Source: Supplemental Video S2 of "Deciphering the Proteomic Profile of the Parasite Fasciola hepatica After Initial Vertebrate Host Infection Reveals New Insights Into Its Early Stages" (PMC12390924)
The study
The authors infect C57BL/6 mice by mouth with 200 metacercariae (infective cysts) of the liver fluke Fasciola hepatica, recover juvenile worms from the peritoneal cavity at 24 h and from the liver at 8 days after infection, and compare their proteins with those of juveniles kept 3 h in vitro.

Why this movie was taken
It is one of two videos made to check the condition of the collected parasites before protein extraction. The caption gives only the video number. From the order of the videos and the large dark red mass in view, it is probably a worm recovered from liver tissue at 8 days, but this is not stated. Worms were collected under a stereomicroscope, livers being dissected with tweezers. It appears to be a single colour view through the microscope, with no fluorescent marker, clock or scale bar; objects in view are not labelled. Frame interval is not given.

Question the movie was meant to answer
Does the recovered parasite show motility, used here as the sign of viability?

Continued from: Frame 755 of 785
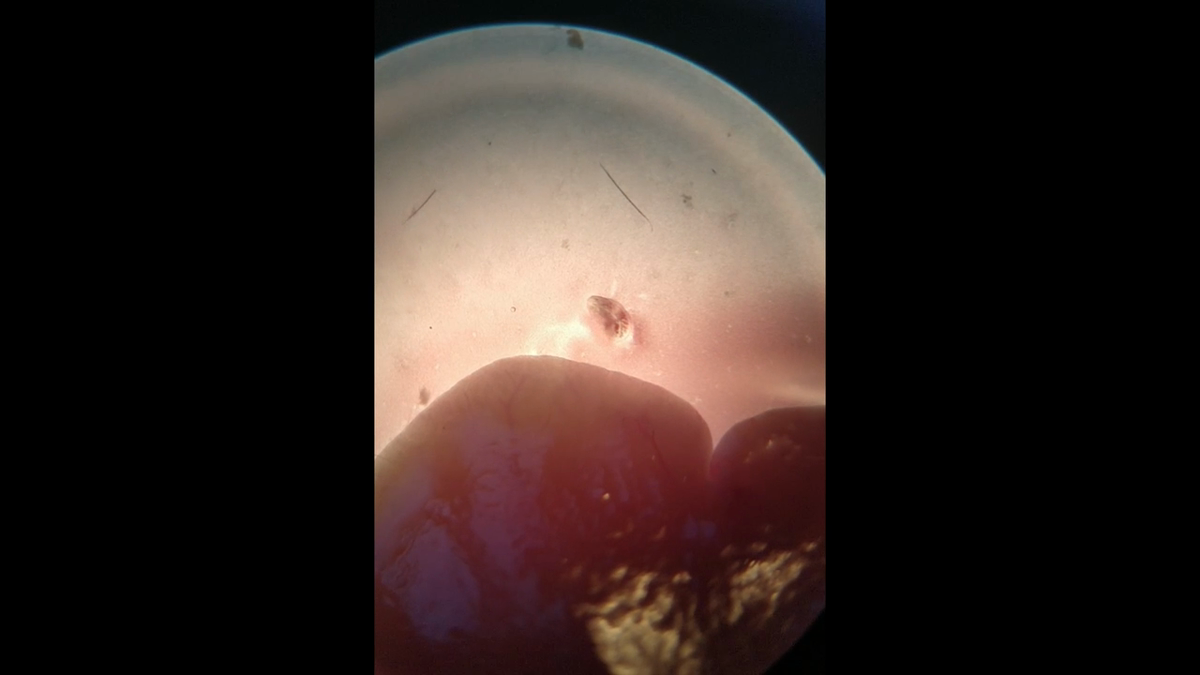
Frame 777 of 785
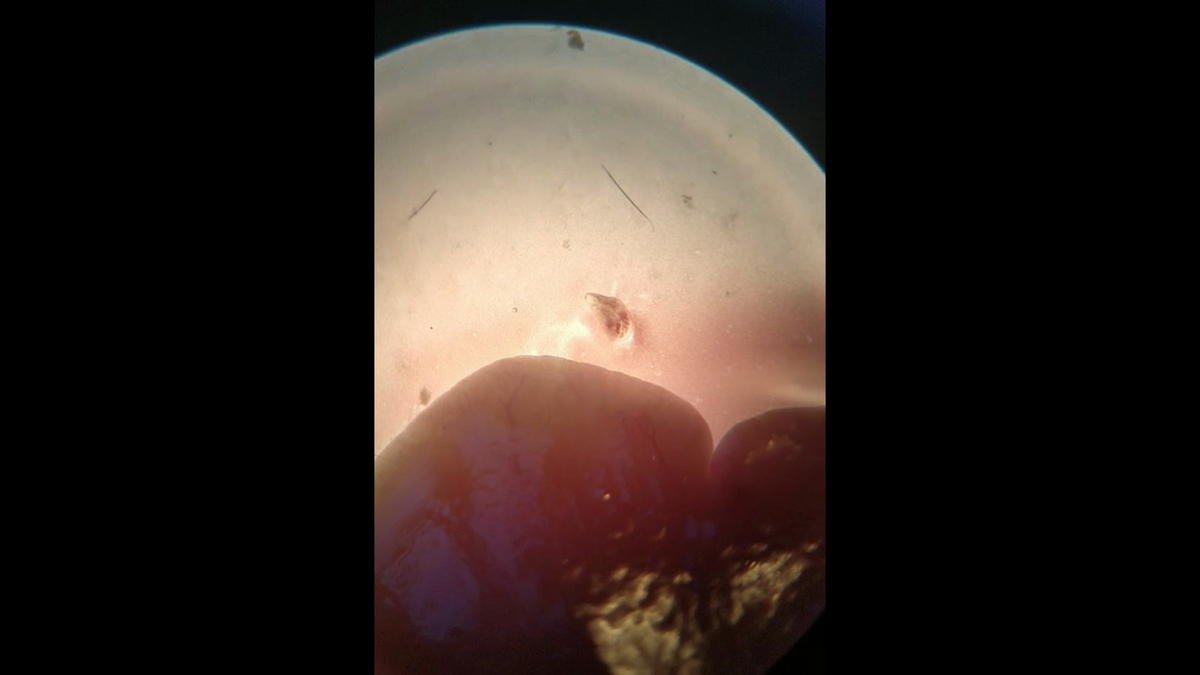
The worm narrows its front again, drawing the broad, rounded cap into a small, tapered tip, so the smooth oval becomes a teardrop. The change is gradual. The tip advances only slightly, but against a small debris drift, and it hooks a little sideways with a shallow hollow forming on its tissue-facing side. The rear stays near its place.

Circular muscle is probably squeezing the front again while longitudinal fibres on the hollow side hold the bend. Because the fifth reach was never fully withdrawn, this is probably a renewed push from a half-relaxed state, or the start of a sixth reach. A slight roll could also sharpen the outline.

The front is paler as it narrows, as in earlier reaches, while dark patches and branches remain in the rear; that fits thinner tissue and perhaps gut contents kept behind, although brighter lighting contributes. Under the hooked tip is a small pale hollow with a dark curved lip, as an oral sucker might look in profile, but a bent, translucent edge could give the same outline. Motility continues near the end of the film, which supports viability, but the worm still has not crawled.

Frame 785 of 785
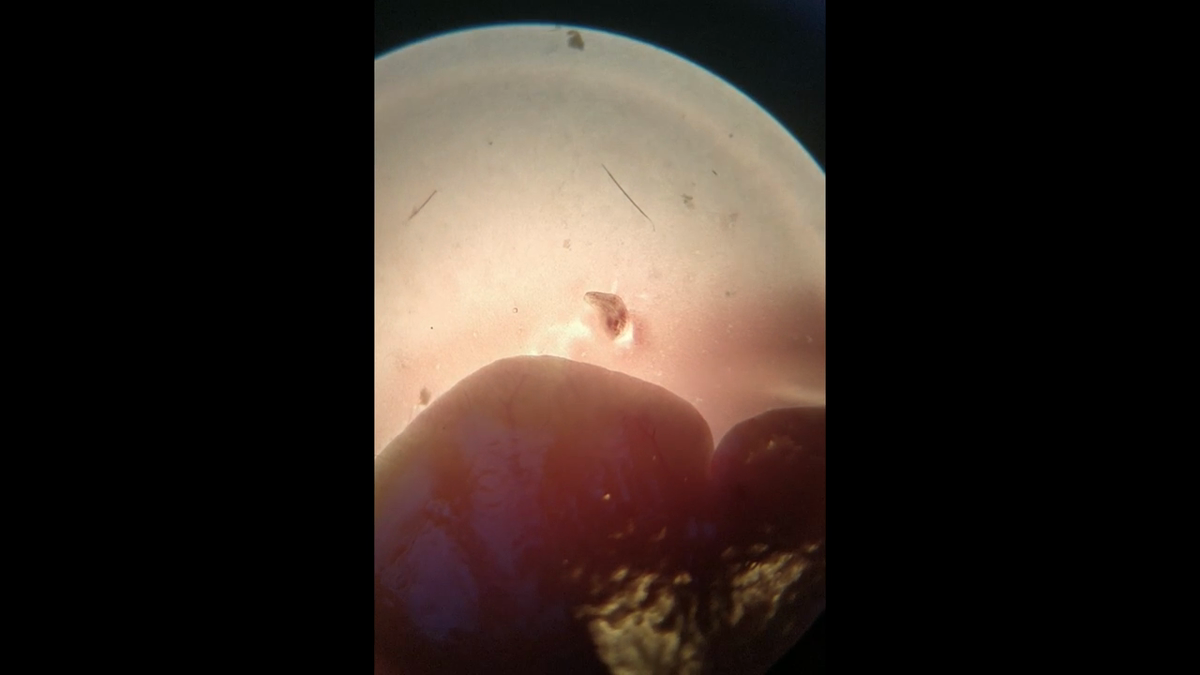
The worm carries its renewed push into a sixth reach, or a continuation of the fifth. The tapered tip fills out into a blunt lobe, and the hollow on the tissue-facing side deepens until the teardrop becomes a hook. The change builds gradually over these few frames. The tip gains almost no distance, but nearby debris is nearly still, so the worm itself is bending.

Longitudinal muscle on the hollow side is probably shortening, while tissue pushed forward from the narrowing rear swells the front. The deepening hollow supports the bend proposed in the last note, although a slight roll could still help narrow the rear. The reddish patches gather into a smaller dark area there, through bunched gut contents or simply overlapping tissue.

The film ends with the worm still active. Repeated reaching, withdrawal and turning to both sides show motility and support viability, but not crawling, feeding or sucker grip. The species, tissue and 8-day stage remain inferred.

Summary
The worm, probably a juvenile *Fasciola hepatica* beside mouse liver, repeatedly reaches with one end and gathers itself again, without leaving its spot. Times are frame numbers, because the frame interval is unknown. Circular muscle probably narrows and lengthens the front, longitudinal muscle shortens or bends it, and soft tissue of near-constant volume passes the force along. These muscle roles come from other work and body shape, since no muscle is visible.

The worm starts hooked (1), extends (19–35), contracts (53–71), opens into a flat leaf (about 97–133) and reaches again by 185. It contracts by 257, then bends (281) and reaches to the other side (303). It withdraws (about 331–367), and its front swings across the compact body (to 455). A fourth reach forms by 537, with the tail swinging outward on the way, and is withdrawn by 609. The worm stays mostly curled through 661, makes a shorter fifth reach (about 700–731), partly relaxes (755), and renews its push (777–785).

Some anatomy shows through. A ringed disc with a dark centre at the base of the arm (9–51, 287–311) is probably the ventral sucker, which makes the probing end the head. Dark ribs along a pale midline in the rear (97–187, 367–455) are probably branched, filled gut caeca.

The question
The movie clearly shows motility. Frames 1–71 give the first reach and contraction, 185 and 257 a second cycle, 281–367 a reach to the other side and its withdrawal, and 537–609 a fourth. Frames 661–785 show that activity continues to the end. A floating particle near the worm drifts steadily one way by about two thirds of the worm's contracted length, but the compact worm sits in nearly the same place at 103 and 609, so flow does not explain its shape changes. Repeated reversals make recoil unlikely.

Viability, as the study defines it, is therefore supported for this one worm. The movie does not show normal vigour, sustained crawling, sucker grip, feeding or the state of other worms, and the species, tissue and 8-day stage are inferred. The branched, filled gut does fit a feeding worm: in culture, caeca are still simple in the first week (PMC5021332), and branching goes with feeding on host cells (PMC11938319). The worm in the companion video moves in a similar way but shows no such dark branches.

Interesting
1. The probable ventral sucker stays still while the front extends (9–47, 287–311), yet the tail later swings out (455–497) and back past its start (609), over more than half a contracted length. The middle of the body may hold the worm while both ends move, or it may simply rest on the dish. Confidence is high that the rear is not fixed, low in sucker grip. Side-view imaging, or gentle flow over worms on smooth and gel surfaces, would test this.

2. The contracted worm bends its front (247–257) or carries it across the body (403–455) with little lengthening, and it reaches to both sides (185, 303). Bending and extension may have separate nerve control, allowing a directed search. Confidence is moderate, because rolling can mimic bending. Two-angle filming, with drugs acting on serotonergic or cholinergic signalling, would help; a gradient of liver extract could test direction.

3. The dark branches form an open comb in the flat leaf (97–133) but a dense fan when the front is drawn out (145–163). Body movements may push gut contents back and forth, mixing the meal. Confidence is high that dark branches are there, low that contents move, because rolling and thickness also change. Worms fed a fluorescent tracer and imaged at higher magnification would show whether contents move.

